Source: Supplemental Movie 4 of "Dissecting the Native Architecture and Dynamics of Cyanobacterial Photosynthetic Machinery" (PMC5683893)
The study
The authors tag four photosynthetic complexes (PSI, PSII, ATP synthase, cytochrome b6f), one per strain, with eGFP in the rod-shaped cyanobacterium Synechococcus elongatus PCC 7942, and use live imaging to examine where they sit in the thylakoid membranes and how they move.

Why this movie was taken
It is one of four, one per strain, recorded after intense red light (633 nm laser, 1.5 min). Here cytochrome b6f carries eGFP on its PetA subunit, expressed from its native locus. Confocal time-lapse of several live cells, single panel. Green is taken to be eGFP (the tagged complex) and red chlorophyll, which marks the thylakoid membranes; overlap looks yellow to orange. The stated recording time is 12 min; frame interval and scale are not given. Matching movies were made without red light.

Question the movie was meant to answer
After red light, does the distribution of the tagged complex within the cell change over minutes, and how does it compare with that of chlorophyll?

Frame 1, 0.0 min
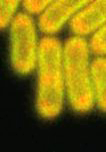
These rod-shaped cyanobacteria photosynthesise in thylakoid membranes, which in this species are known to run as layered sheets just inside the cell envelope, around a central cytoplasm holding DNA and carboxysomes. Cytochrome b6f is the hub of their electron transport: it oxidises plastoquinol, passes electrons through cytochrome f (PetA, the tagged subunit) towards PSI, and moves protons into the lumen for ATP synthase. It also serves cyclic and respiratory flow. Light at 633 nm is absorbed mainly by phycobilisomes, so the intense dose probably drove PSII hard and reduced the plastoquinone pool. In *Synechococcus* PCC 7942 itself, intense red light is reported to turn about 50-60% of PSII from static to mobile, with long-range reorganisation [PMC4756276]; the test here is whether b6f also redistributes over minutes.

At this first time point, b6f-eGFP lies in the peripheral thylakoids along both flanks of most rods, around a dimmer interior, and largely overlaps chlorophyll. The match is uneven: eGFP is relatively strong along the long sides, while chlorophyll outweighs it in patches near the poles and around the middle of one long cell, possibly a future division site. Thylakoids therefore seem to differ locally in b6f relative to chlorophyll emission. With no pre-light frame, this pattern cannot be credited to the red light.

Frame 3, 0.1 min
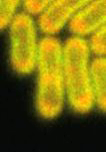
Cytochrome b6f has not visibly redistributed over this short interval. The complex still follows the peripheral thylakoids along the rods' flanks, and chlorophyll still outweighs it near most poles and across the middle of the long cell. These larger differences in composition persist from one frame to the next, so they probably reflect real regional differences in the thylakoids rather than noise.

The finer texture does differ: small eGFP-rich spots now stand out on the left-hand cell's outer flank and where the two long neighbours abut. One step cannot separate clustering of b6f from photon noise or a slight focus shift. Focus is a real concern, because the dim interiors look clearer in both long cells, as expected if the optical section now passes nearer the cytoplasmic core. In one of these cells, the chlorophyll-rich band lies between two dimmer regions. That would fit thylakoids near a future division site, but no constriction is visible.

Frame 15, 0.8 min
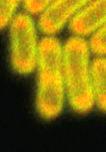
Chlorophyll fluorescence rises at the cell poles within the first minute, while cytochrome b6f stays along the flank thylakoids. Averaged over eight poles, chlorophyll brightness is up by about 3-4%, well beyond the frame-to-frame flicker, whereas polar b6f-eGFP stays within about 2% of its starting level. The poles are therefore gaining chlorophyll signal rather than losing b6f. Chlorophyll proteins or phycobilisomes may be gathering there, or the emission yield of resident PSII may be changing; the image cannot tell these apart. Any change in plastoquinone redox state could still alter electron flow through b6f without moving it.

The small eGFP-rich spots noted at 0.1 min do not form stable clusters: the one on the left-hand cell's outer flank fades and partly returns, and others come and go. eGFP enrichment recurs mainly where neighbouring cells abut, most steadily between the left-hand cell and its long neighbour, where blurred signal from two adjacent membranes may add together.

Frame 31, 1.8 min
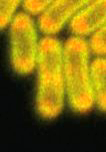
Chlorophyll fluorescence keeps strengthening at the poles through this second minute, now about 6% above its start, and the bright polar caps spread. Cytochrome b6f does not follow: polar eGFP is unchanged to within about 1%, and the complex still lines the flanks in every rod. Chlorophyll meanwhile falls by about 5% along the left-hand cell's inner flank, so this is not a uniform rise. Because the brightest cap pixels reach the display limit, the polar gain is underestimated.

Chlorophyll signal does not measure photosystem abundance directly. At room temperature, cyanobacterial red fluorescence is known to come mostly from PSII, often with some phycobilisome emission, and its yield depends on photochemical state. State transitions alone fit poorly, because in this species they change PSII fluorescence nearly uniformly through the cell [PMC8154081]. Movement of mobilised PSII or local release of phycobilisomes is possible.

The left long cell's mid-cell band is bright in both signals, so b6f is present there too; more membrane may lie in the optical section. Brief eGFP-rich spots appear along different flanks, but none grows or travels.

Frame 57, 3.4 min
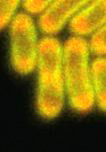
Cytochrome b6f signal becomes more unevenly spread along the left long cell, although no complex-rich patch is seen to travel. Between 1.8 and 3.4 min, eGFP in the cell's upper dim region falls by about 9%, while chlorophyll there hardly changes; eGFP in the neighbouring mid-cell band rises by about 5%. The cytoplasmic core is therefore outlined more sharply in eGFP. Some b6f may have shifted along or between membrane layers, but a small change in optical section could contribute. The cell's lower dim region shows little change, so the effect is local.

Elsewhere the complex keeps to the flank thylakoids. Chlorophyll emission dominates the poles still more, but its rise has slowed. Small eGFP-rich spots appear on different flanks of the long cells and disappear again without travelling, so stable clusters are not forming.

Where the two long cells abut, each cell keeps its own eGFP-rich edge on either side of a darker gap, as it has on average since the start. Each flank therefore probably carries b6f-rich membrane, although blur may add to the signal.

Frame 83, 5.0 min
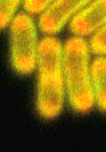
The b6f-eGFP signal begins to fade unevenly. Between 3.4 and 5.0 min it drops by about 9% on the left long cell's outer flank and 7% on the right long cell's inner flank, but only about 2% over all cells together; the flank of the cell at the right edge holds its level. Neither poles nor interiors of the long cells gain eGFP, so the loss favours bleaching or focus over relocation, though uniform bleaching alone would not spare some membranes.

Chlorophyll emission still dominates the poles, and its rise is levelling off. Part of that plateau comes from the display limit, so slower change there could be hidden. The left long cell keeps its mixed mid-cell band without constricting. Brief eGFP-rich patches on the flanks stay within the flicker, so they give no sign of b6f clustering.

The dark gap between the long cells is less distinct, mainly because the right long cell's flank beside it has dimmed. Overlapping signal from both cells may still contribute to the enrichment there.

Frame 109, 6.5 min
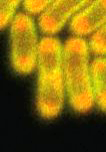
Cytochrome b6f signal now diverges between cells. On the flank of the right-edge cell that faces the right long cell, eGFP rises by about 4-5% since 5.0 min while the field as a whole fades by about 2%; the right long cell's interior loses about 5%. A slight tilt or focus change could brighten one cell and dim its neighbour, so a local b6f gain is possible but unproven. Chlorophyll emission still dominates the poles. The left long cell's mid-cell band holds its level in both signals and has not constricted.

One stretch of the left-hand cell's inner flank, near its upper pole, stays relatively eGFP-rich until about 6 min and then weakens. Its brightness fluctuates without the patch travelling. This stretch faces a gap rather than a closely abutting cell, so overlapping blur from a neighbour cannot account for all flank enrichment. The membrane there is probably locally richer in b6f relative to chlorophyll emission.

The same cell's interior looks more chlorophyll-weighted because its eGFP has fallen by about 5%. Without a matching eGFP gain elsewhere in that cell, bleaching or focus remains likelier than b6f leaving it.

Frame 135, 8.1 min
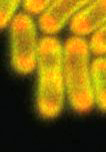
Cytochrome b6f reaches its highest signal in the right-edge cell's flank facing the right long cell. eGFP there is now about 10% above its start, although the whole field has faded by about 6%, and the stretch neither spreads clearly nor travels. Bleaching cannot produce such a rise. Local b6f accumulation could, but so could a small change in optical section, because chlorophyll there has risen about 5% as well and this cell is cut by the image edge.

In the left long cell, the lower dim region begins to gain eGFP, by about 7% since 6.5 min, while its chlorophyll is steady. The mid-cell band remains bright in both signals. The complex could be spreading into membrane beside the band, or membrane with more b6f may be entering the section.

Chlorophyll emission still dominates the poles, and the left-hand cell's lower cap keeps its enlarged size. The right long cell has no comparable mid-cell band, and its interior remains more chlorophyll-weighted because eGFP has dropped. Its poles have lost eGFP too, so transfer from interior to poles is unsupported.

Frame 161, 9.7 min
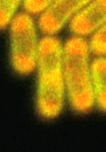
Cytochrome b6f continues to fill the left long cell's lower dim region: eGFP there is up by about 6% since 8.1 min, and chlorophyll also rises slightly. The dim core is becoming less distinct in both signals, which fits membrane entering the optical section at least as well as movement of b6f alone. The mid-cell band stays bright and mixed between this region and the upper dim one. These regions could be the cytoplasmic interiors of two future daughters, with thylakoids crossing between them. The lack of constriction does not argue against this, because *Synechococcus* is known to divide over hours.

The right long cell is now at its dimmest in eGFP, in interior, inner flank and poles alike, while its chlorophyll changes little. Its poles gain no eGFP, so export of b6f from interior to poles is unsupported; bleaching or focus could explain the loss.

The right-edge cell keeps its eGFP-rich flank, though the brightest point shifts slightly back and forth. The stretch near the left-hand cell's upper pole weakens further; a momentary brightening at 8.8 min is flicker. Chlorophyll emission still dominates the poles.

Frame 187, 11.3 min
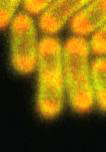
The right long cell regains b6f-eGFP signal throughout. Between about 9.6 and 11.3 min, its lower interior and inner flank brighten by about 8-9% and its poles by about 5%, while chlorophyll hardly changes. Bleaching would not reverse like this, and a changing chlorophyll yield would not brighten eGFP. Because poles and interior rise together, b6f moving from one to the other does not explain it either. A small focus or tilt change is the likeliest cause, helped perhaps by the different depths sampled in the two signals.

Elsewhere the regional arrangement remains: b6f is relatively enriched along flank thylakoids, chlorophyll emission dominates the poles, and the left long cell retains its mixed mid-cell band without constricting. The right-edge cell's enriched flank weakens after about 10 min but stays in place. Regional differences in b6f are thus probably lasting, although individual complexes may still diffuse. Whether red light has any subtle effect needs the matching unexposed movie.

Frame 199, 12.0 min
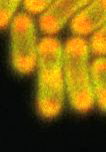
Cytochrome b6f ends the recording still enriched along flank thylakoids, while chlorophyll emission dominates the poles more strongly than at the start. Over 12 minutes, polar chlorophyll has risen by at least 9%, whereas polar b6f-eGFP has fallen by about 7%, slightly less than the 10% fading of the whole field. The left long cell's mid-cell band has kept its starting eGFP level, and the left-hand cell's two flanks have lost 17-19%. Bleaching therefore cannot be the whole story, but a contribution from focus is likely late on, because flank contrast softens in both signals.

A bright eGFP-rich spot at the mid-cell band's inner edge appears only at 11.6 min, so noise or a brief focus change explains it better than a cluster of complexes. The same cell's inner flank near its upper pole looks eGFP-rich at the end, but the brightening is no larger than earlier flicker. The right-edge cell's flank remains enriched, supporting a lasting regional difference.

No wholesale b6f relocation follows the red light, although the pattern drifts by modest amounts. Stability on average does not mean the complexes are immobile, because rapid exchange could maintain it; photobleaching recovery would test that. Electron flow through b6f may also have changed without relocation.

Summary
Cytochrome b6f links the two photosystems: it oxidises plastoquinol, passes electrons towards PSI and moves protons into the thylakoid lumen. The red light probably drove PSII and reduced the plastoquinone pool, although redox state was not measured. At 0.0 min, b6f-eGFP largely overlaps chlorophyll in the peripheral thylakoids and is relatively strong along the flanks. It keeps this flank-weighted layout to 12.0 min, without large moving clusters or travelling patches.

The clearest change is in chlorophyll. Its fluorescence rises at the poles from the first minute, by about 6% at 1.8 min and at least 9% by the end, and the bright caps spread; many cap pixels reach the display limit, so this is a minimum. Polar b6f-eGFP stays level for about three minutes, then fades by about 7%. Overall eGFP falls by about 10%, but unevenly: the left-hand cell's flanks lose 17-19%, the left long cell's mid-cell band loses nothing, and the right-edge cell's flank facing its neighbour gains about 10% by 8 min before falling back. The left long cell's upper dim region loses eGFP by 5 min, while its lower one partly fills after 6.5 min.

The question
The movie answers it partly. b6f does not relocate wholesale, and chlorophyll and b6f behave differently: the poles gain chlorophyll signal without gaining b6f. The eGFP pattern is not frozen, however. Its correlation with the opening falls to about 0.89, against about 0.97 in a companion movie that is probably the unexposed control. In three of four places measured, flank-to-interior eGFP contrast falls (for example from 1.30 to 1.19 in the left-hand cell). Chlorophyll contrast falls there too, so focus or membrane shape may explain it better than b6f moving inwards.

Polar chlorophyll also brightens in another red-light movie of the set but shows no consistent rise in two movies that appear to be controls. This suggests, without proving, a link to red light: the strains are matched only by file order, control brightness appears to have been equalised, and no movie here shows the cells before exposure. Unprocessed channels with matched exposure are needed.

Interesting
1. Chlorophyll caps grow at all eight poles measured, fastest in the first two minutes, while eGFP there is steady. Intense red light is reported to mobilise 50-60% of PSII in this species [PMC4756276], so PSII may gather at the poles; local phycobilisome release or higher emission yield could also do it. State transitions alone fit poorly, because they change PSII fluorescence nearly uniformly through the cell [PMC8154081]. I am confident of the rise, not of its cause. Fluorescence-lifetime imaging with tagged PSII and z-stacks would separate these.

2. The left long cell's mid-cell band keeps its b6f-eGFP while the rest of the field fades, and it lies between two dim regions. It could be thylakoid crossing a future division site, supplied or retained differently from the flanks. Confidence is low, from one cell and one optical section. Imaging tagged FtsZ with b6f through division would test it.

3. The right-edge cell's flank brightens in eGFP between 5 and 8 min and dims after 10 min, while the right long cell beside it does roughly the reverse. Local b6f exchange within each cell is possible, but a slight tilt or focus change would do this more simply. Confidence is moderate for the pattern, low for its cause. Z-stacks of isolated cells would test it, and photobleaching recovery would show whether complexes exchange.

